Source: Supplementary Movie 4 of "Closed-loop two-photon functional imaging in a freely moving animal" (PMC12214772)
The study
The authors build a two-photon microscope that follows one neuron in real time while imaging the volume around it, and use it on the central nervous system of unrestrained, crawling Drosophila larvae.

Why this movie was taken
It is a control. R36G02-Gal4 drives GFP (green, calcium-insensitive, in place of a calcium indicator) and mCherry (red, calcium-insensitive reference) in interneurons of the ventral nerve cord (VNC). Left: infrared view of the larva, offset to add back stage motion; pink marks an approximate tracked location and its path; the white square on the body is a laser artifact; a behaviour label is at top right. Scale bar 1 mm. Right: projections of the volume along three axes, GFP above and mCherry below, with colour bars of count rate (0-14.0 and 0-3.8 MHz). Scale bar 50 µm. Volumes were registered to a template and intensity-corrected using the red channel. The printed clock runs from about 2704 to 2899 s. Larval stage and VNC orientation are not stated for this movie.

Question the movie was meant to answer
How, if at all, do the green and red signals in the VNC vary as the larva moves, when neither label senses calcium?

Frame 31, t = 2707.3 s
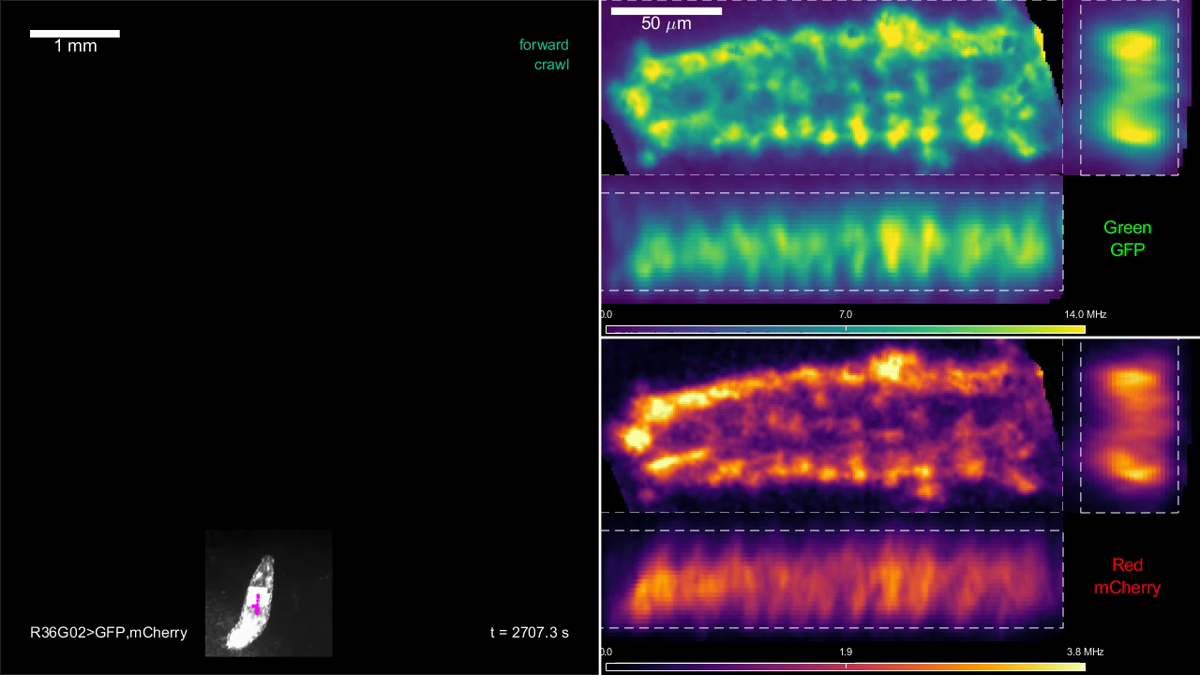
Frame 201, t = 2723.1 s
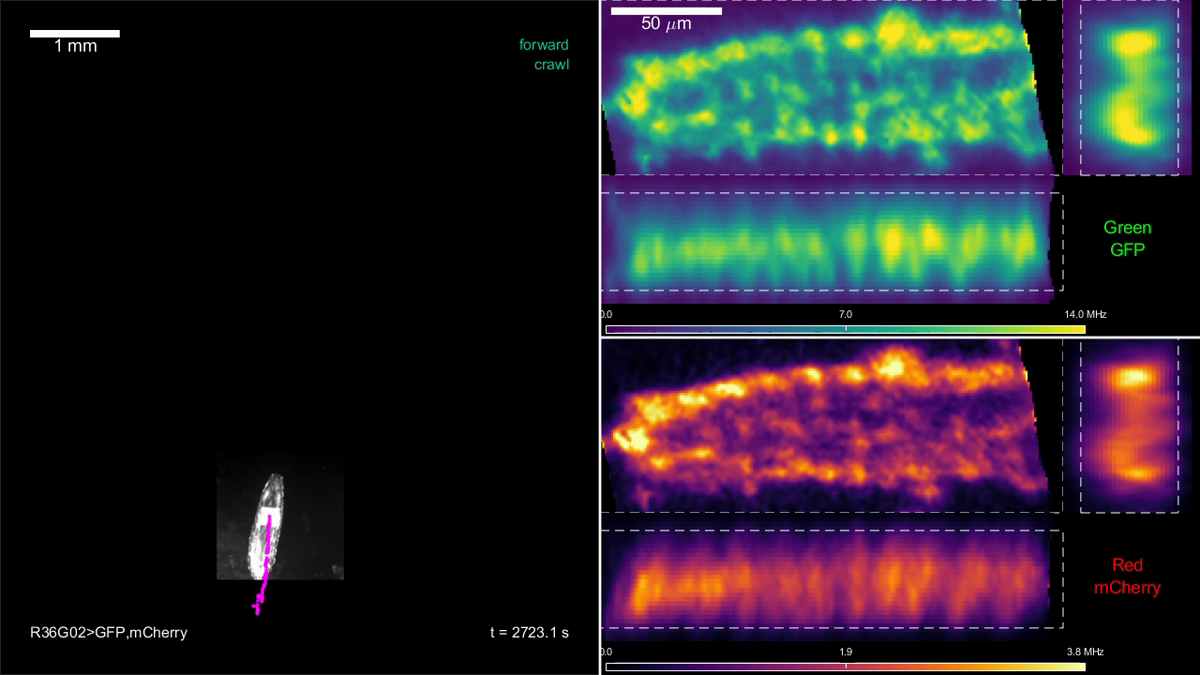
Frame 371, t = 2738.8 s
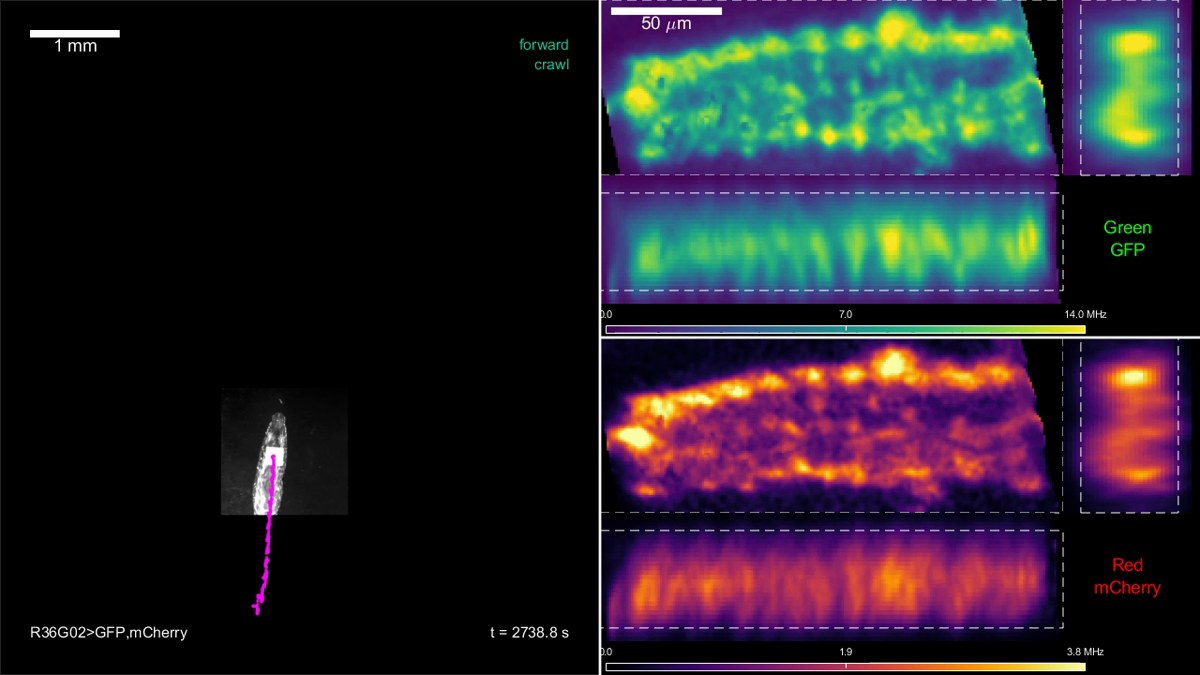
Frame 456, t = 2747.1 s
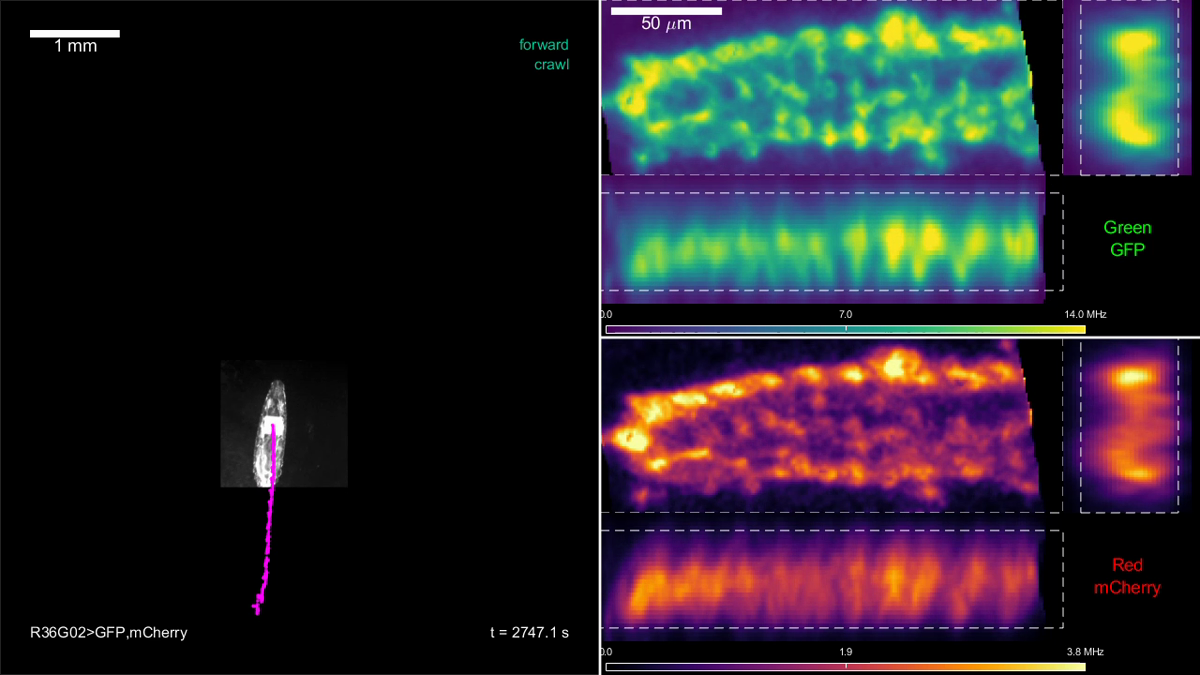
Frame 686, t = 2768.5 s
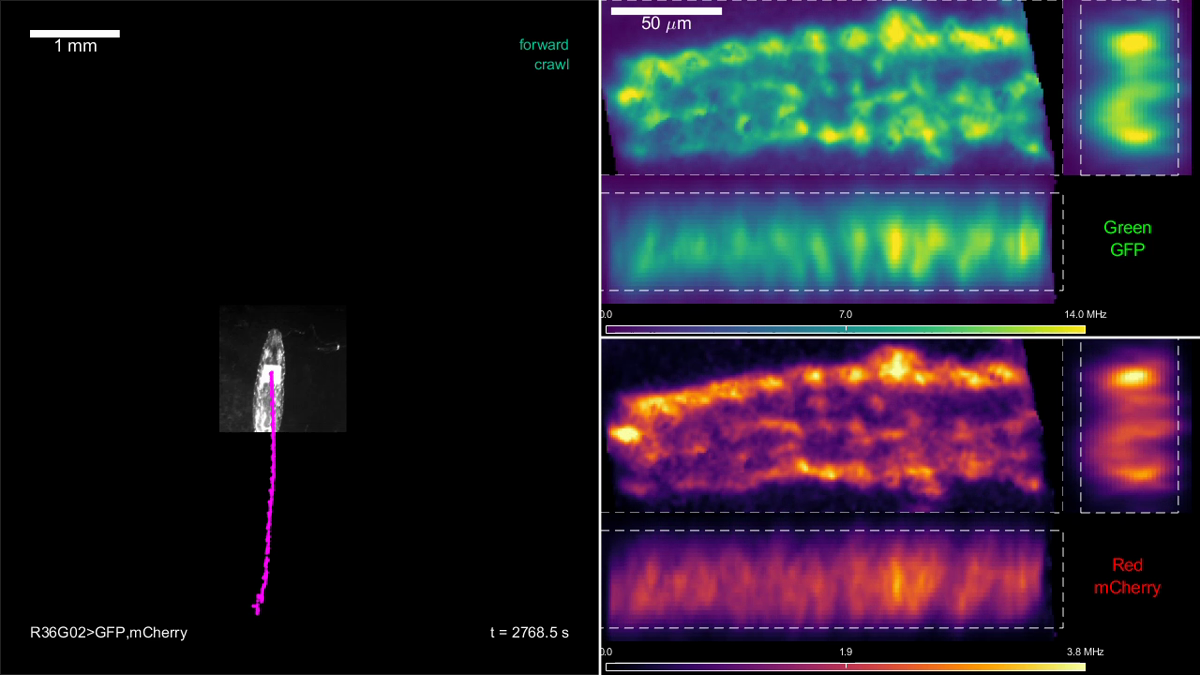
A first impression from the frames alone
Calcium-blind neurons show a stride-locked, tail-first 'wave' of signal loss. GFP and mCherry lose and regain their segmental pattern about once per stride. The tail goes first and, in slower strides, the front follows roughly 0.4-1 s later (e.g. 2777.8 to 2779.3 s). The order and timing resemble the forward motor wave a calcium indicator would be expected to report here, yet neither protein senses calcium. The artifact is therefore organised in space and phase rather than random. Inference: a body-wall contraction wave displaces the cord segment by segment, so its deformation may be a mechanical readout of the wave. Stride-triggered averaging would not remove such an artifact.

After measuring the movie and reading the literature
Crawling larva's nerve cord shifts tail first
In one forward-crawling fly larva with calcium-blind labels, the corrected image of the nerve cord degraded once per stride, tail before front in 40 of 44 strides, and in a second larva front before tail in all 11 backward strides detected, most likely because the cord itself shifts and deforms in that order.

Two tests the interpretation needs were not run: body-wall segment timing, and unregistered displacement during backward crawling. The cause is therefore untested.

When this larva crawls forward, the corrected image of its nerve cord falls apart once per stride and recovers. The first reader saw the tail go first, and that is correct: the front lost its resting pattern after the tail in 40 of 44 strides for mCherry and 41 of 45 for GFP, with a median delay near 0.4 s. The delay grows with stride period, from 0.1 to 0.9 s, though it falls in the three slowest strides. 'Signal loss' overstates it: bin brightness varies by a few per cent. The pattern is lost, not the light.

Scan order does not explain this; the delay is several volume times long and varies with the stride. Nor does software alone: in the unregistered control movie the tail moves about 9 um relative to the tracked cell, and the front follows about 0.6 s later. In a second larva, mCherry loss ran front-first in 11 of 11 backward strides, but tail-first in only 15 of 22 forward strides, with one long forward bout showing no lag. A third larva was inconclusive, 8 of 10.

The interpretation holds only in part. Displacement is ordered, but evidence on its form conflicts. Axial lags in raw images are fairly graded; registered-image timing steps mid-cord and is not monotonic; the posterior half swings sideways almost in unison; and strain gives no clean wave. It does not share the neural wave's timing: forward mCherry loss in Movie 1 occupies about a tenth of the stride, while the GCaMP wave takes about six tenths over a similar stretch. Body-wall contraction is known to run linearly along segments, but calling the cord its readout remains inference.

The source says the brain bends and compresses, and reports minimal modulation in GFP animals with no travelling wave of intensity. Its Fig. S3d still plots a stride-locked rise of about 1.45 in the most posterior control volume; I find ratio modulation up to 18% in a posterior mid-strip bin. The paper argues motion artefacts are unlikely to depend on crawl direction; in the one larva tested, image fidelity did. This does not overturn the calcium wave, which spans far more of the stride. It suggests that stride averaging keeps the artefact, and that direction reversal alone is not proof of neural origin.

Nearest opened paper: PMC10303936, which reports crawling-induced brain deformation. New here is the order along the cord, shown well in one larva.

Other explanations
1. Smooth segment-by-segment readout of the body-wall wave, as the reader proposed (about 12%). For: raw axial lags are fairly graded from tail to front (0, -.10, -.01, .15, .35, .55, .62, .65, .69 s); direction and growth with period fit. Against: registered-image timing is non-monotonic; no clean strain wave; about 0.1 cycle end to end. In Movie 1 the GCaMP wave sweeps about 0.6 cycle from bin 0 to bin 5, while forward mCherry loss stays within about 0.1 cycle. Body-wall segment timing is linear (R2 0.98).
2. Registration alone makes the order (about 6%). For: loss is least mid-cord, near the laterally still point; patch-like scrambling is visible. Against: order in unregistered axial displacement. Not excluded for the backward reversal, which was not measured in raw images.
3. Scan order (about 2%). Against: Pong scanning spreads sampling in time; lag reaches 0.9 s and reverses with crawl direction. The scan direction itself could not be reversed as the reader's refutation asks.
4. Noise, drift or repeated frames. Against: 40 of 44 strides, two colours, no repeats.
5. True calcium signal: excluded by the labels in the control.

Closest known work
Nearest opened: PMC10303936 (passages): peristaltic crawling induces 3D rotations, translations and deformations of the brain 'out of sync with the animal's external movement' (citing Sun and Heckscher 2016, which one search did not find). Left as new: the order along the cord in one GFP larva, its dependence on stride period, and reversal in one larva.
PMC12214772 (opened; source): same movies; deformation and fluctuation reported; no ordering found.
PMC4637366 (opened, passages): body-wall contraction runs posterior-to-anterior forward and the reverse backward, linear along segments. Same directions; body wall, not cord displacement.
PMC6224482 (search abstract only): motion artefacts in optical mapping of beating hearts.
PMC6624193 (search abstract only): position, deformation and calcium of body-wall proprioceptors.

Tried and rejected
Local contrast energy gave unstable lags. Strain and bend from block matching were noisy and mixed. The tracked path tip ratchets upward, so it marks forward jumps only. Stricter Movie 1 forward detection found 9 strides and no significant order; looser detection found 22. I chose both thresholds, so p=0.04 is weak. Bout cross-correlation in Movie 1 gave no lag in one long forward bout. In stride-averaged Movie 1 forward loss, the tailmost bin peaks late (0.50 against 0.42 for bins 1-4), against the order, though that bin is weakly modulated. Movie 6 bins included static dashed lines, which inflate correlation. Colour inversion is approximate and saturates, so brightness percentages are estimates.

